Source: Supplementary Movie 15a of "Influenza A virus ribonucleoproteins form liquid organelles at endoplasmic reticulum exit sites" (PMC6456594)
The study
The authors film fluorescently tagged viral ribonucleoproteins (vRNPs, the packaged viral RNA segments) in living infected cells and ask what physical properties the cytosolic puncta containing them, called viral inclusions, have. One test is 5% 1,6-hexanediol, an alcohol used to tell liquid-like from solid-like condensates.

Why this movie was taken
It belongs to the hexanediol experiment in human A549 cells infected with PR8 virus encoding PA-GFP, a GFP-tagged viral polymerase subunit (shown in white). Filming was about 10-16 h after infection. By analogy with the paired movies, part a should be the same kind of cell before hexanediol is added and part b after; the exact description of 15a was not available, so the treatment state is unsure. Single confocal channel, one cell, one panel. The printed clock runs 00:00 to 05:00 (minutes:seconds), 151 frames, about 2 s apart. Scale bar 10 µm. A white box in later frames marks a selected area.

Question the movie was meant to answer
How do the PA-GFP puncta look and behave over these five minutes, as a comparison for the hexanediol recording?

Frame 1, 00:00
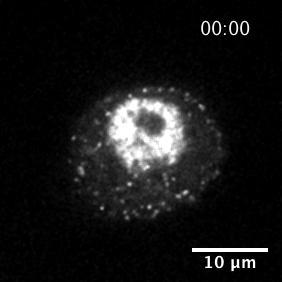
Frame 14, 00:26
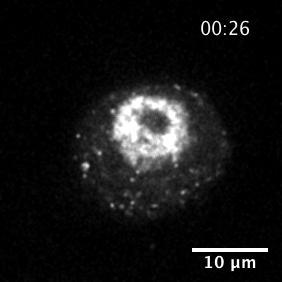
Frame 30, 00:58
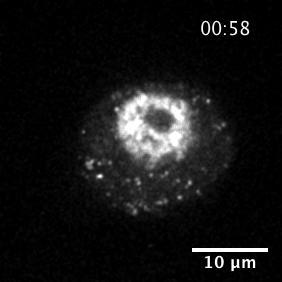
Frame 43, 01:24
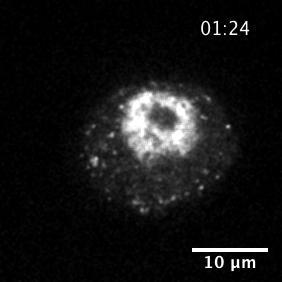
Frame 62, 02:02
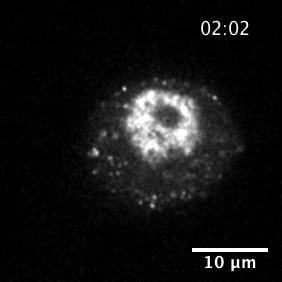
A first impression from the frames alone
One small PA-GFP punctum rides with the nuclear rim for about three and a half minutes while its neighbours reshuffle. Seen: in nearly every sampled frame from 00:00 to 03:34 a single round punctum sits just outside the same point of the nuclear rim. The cell image shifts by roughly 3 µm, yet the punctum's offset from the probable nucleolus stays nearly constant (within about half a micrometre by eye). Puncta in the lower cytoplasm change within seconds. It is not the cell-edge punctum that the notes call tethered from about 01:30; both are visible together. Known: vRNPs leave through nuclear pores, and Rab11 recycling endosomes often gather near the microtubule organising centre. Inference: it may be an inclusion anchored to the envelope or perinuclear ER, a stable export or loading site, or material held at the centrosome. Identity between frames is inferred from position, so successive puncta occupying one site would be equally interesting.

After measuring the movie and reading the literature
A nearly motionless viral dot beside the nucleus
In one flu-infected cell, one small dot of tagged viral polymerase stays within about a third of a micrometre of one point beside the nucleus for over three and a half minutes while most other dots wander, though a few others in the same thin strip of cytoplasm are also slow.

Influenza genome particles leave the nucleus and gather in cytosolic inclusions that move, fuse and split. One seemed to ride with the nucleus. The cause cannot be tested here: there is no marker, z-stack or bleaching experiment, and the finding is one dot in one cell.

The dot is real. After registering frames on the nucleus, it was found in every frame up to 118, with a spread of 0.10 µm per axis over the claimed window while the nucleus travelled 3.2 µm across the image. Of 258 extranuclear tracks in that window, 9 last at least half of it and this is the tightest. Its mean squared displacement over 8 s is about twenty times below the cytoplasmic median by one linker and five times by another that includes the break-up. A dip separates it from the nuclear body.

Does it follow the nucleus or just sit in a quiet strip of cytoplasm? Its distance to the rim varies less than its distance to the cell edge, 0.075 against 0.185 µm. That favours the nuclear side modestly, since registration used the nucleus. Against a fixed anchor, it creeps 0.23 µm inward while the rim stays, and the edge dot 2 µm away is nearly as still, as are others in the same thin region.

It does not simply leave: it brightens at frames 113-118, elongates and breaks into fainter pieces against the rim. That it received and shed material is inferred.

In the paired recording after hexanediol, a dot near the same rim sector lasts from about frame 48 to the end while extranuclear spots fall from 39 to about 9-13. Five of seven late survivors lie within 1.2 µm of the nucleus, but the nucleus is shrinking, so some may be nuclear. Identity with the first dot is unproven. Hexanediol also immobilises chromatin.

No other cell opened shows a comparable outlier: two have long-lived juxtanuclear dots of ordinary mobility, one movie is too short and one was not measured.

The paper notes hexanediol-resistant inclusions, but I found no mention of this dot in the text passages, Figs 2 and 3, Supplementary Fig. 1, the legends or the review file. Stalled Rab11 foci that merge and split are already published.

Verdict: confirmed observation, most likely a stalled perinuclear inclusion, a new example of known behaviour. A z-stack with lamin, pericentrin, Rab11 and Sec31 markers through hexanediol addition would decide.

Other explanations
1. Nuclear bleb or out-of-plane nuclear lobe, 20%. For: persistent nuclear foci; one focal plane; fragments merge with the rim; in 15b the nucleus shrinks (67 to 50 µm2) and 5 of 7 late surviving spots lie within 1.2 µm of it, some possibly nuclear material. Against: the dip, the break-up, the separated 15b spot. 2. Centrosome/recycling-compartment vRNP pool, 15% (can overlap the best explanation). For: published vRNP accumulation at the MTOC. Against: one small spot, no convergence of puncta seen, no marker. 3. Successive puncta at one site, under 10% for frames 1-112. Against: unbroken 2 s kymograph and steady brightness. Arrival of a second punctum at about frame 113 is possible. 4. Registration, compression or fixed-pattern artefact, under 3%: it moves 3.2 µm across the image with the cell.

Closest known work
Nearest, opened in passages: PMC6946661, live Rab11A and PA-tagged vRNP tracking in A549 cells, with stalled or tethered Rab11A foci that others merge into or split from. Same: long stall, then splitting. Differs: motion not referred to the nuclear rim in the passages read. What is left as new: one punctum followed for minutes in the frame of the nucleus. PMC6456594 (source, opened): hexanediol-resistant inclusions as a class, not this spot. PMC8136845 (opened in passages): NP-Tc puncta around gamma-tubulin at 3-5 hpi, fixed; coalescence and splitting live. PMC3120830 (opened in passages): vRNP at the MTOC, intermittent microtubule movement. PMC7898662 (opened in passages): hexanediol immobilises chromatin. PMC4792379 and PMC10695400 (opened in passages): nothing matching found. PMC12286409 and PMC10154025 (abstract only): vRNPs at remodelled ER sheets; hardening of influenza condensates.

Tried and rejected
Fixed-window presence in other movies: rejected, because the nuclear mask swallowed the known punctum (positive control failed) and most SDs approached those of random peaks; replaced by linking with a tighter mask, which recovers it. Nuclear-foci MSDs: inflated by peak switching, not used as a noise floor. The idea that this is the only static punctum: rejected. 15b as proof of identity: rejected. Strictly fixed distance from the rim: rejected, it creeps 0.23 µm inward.

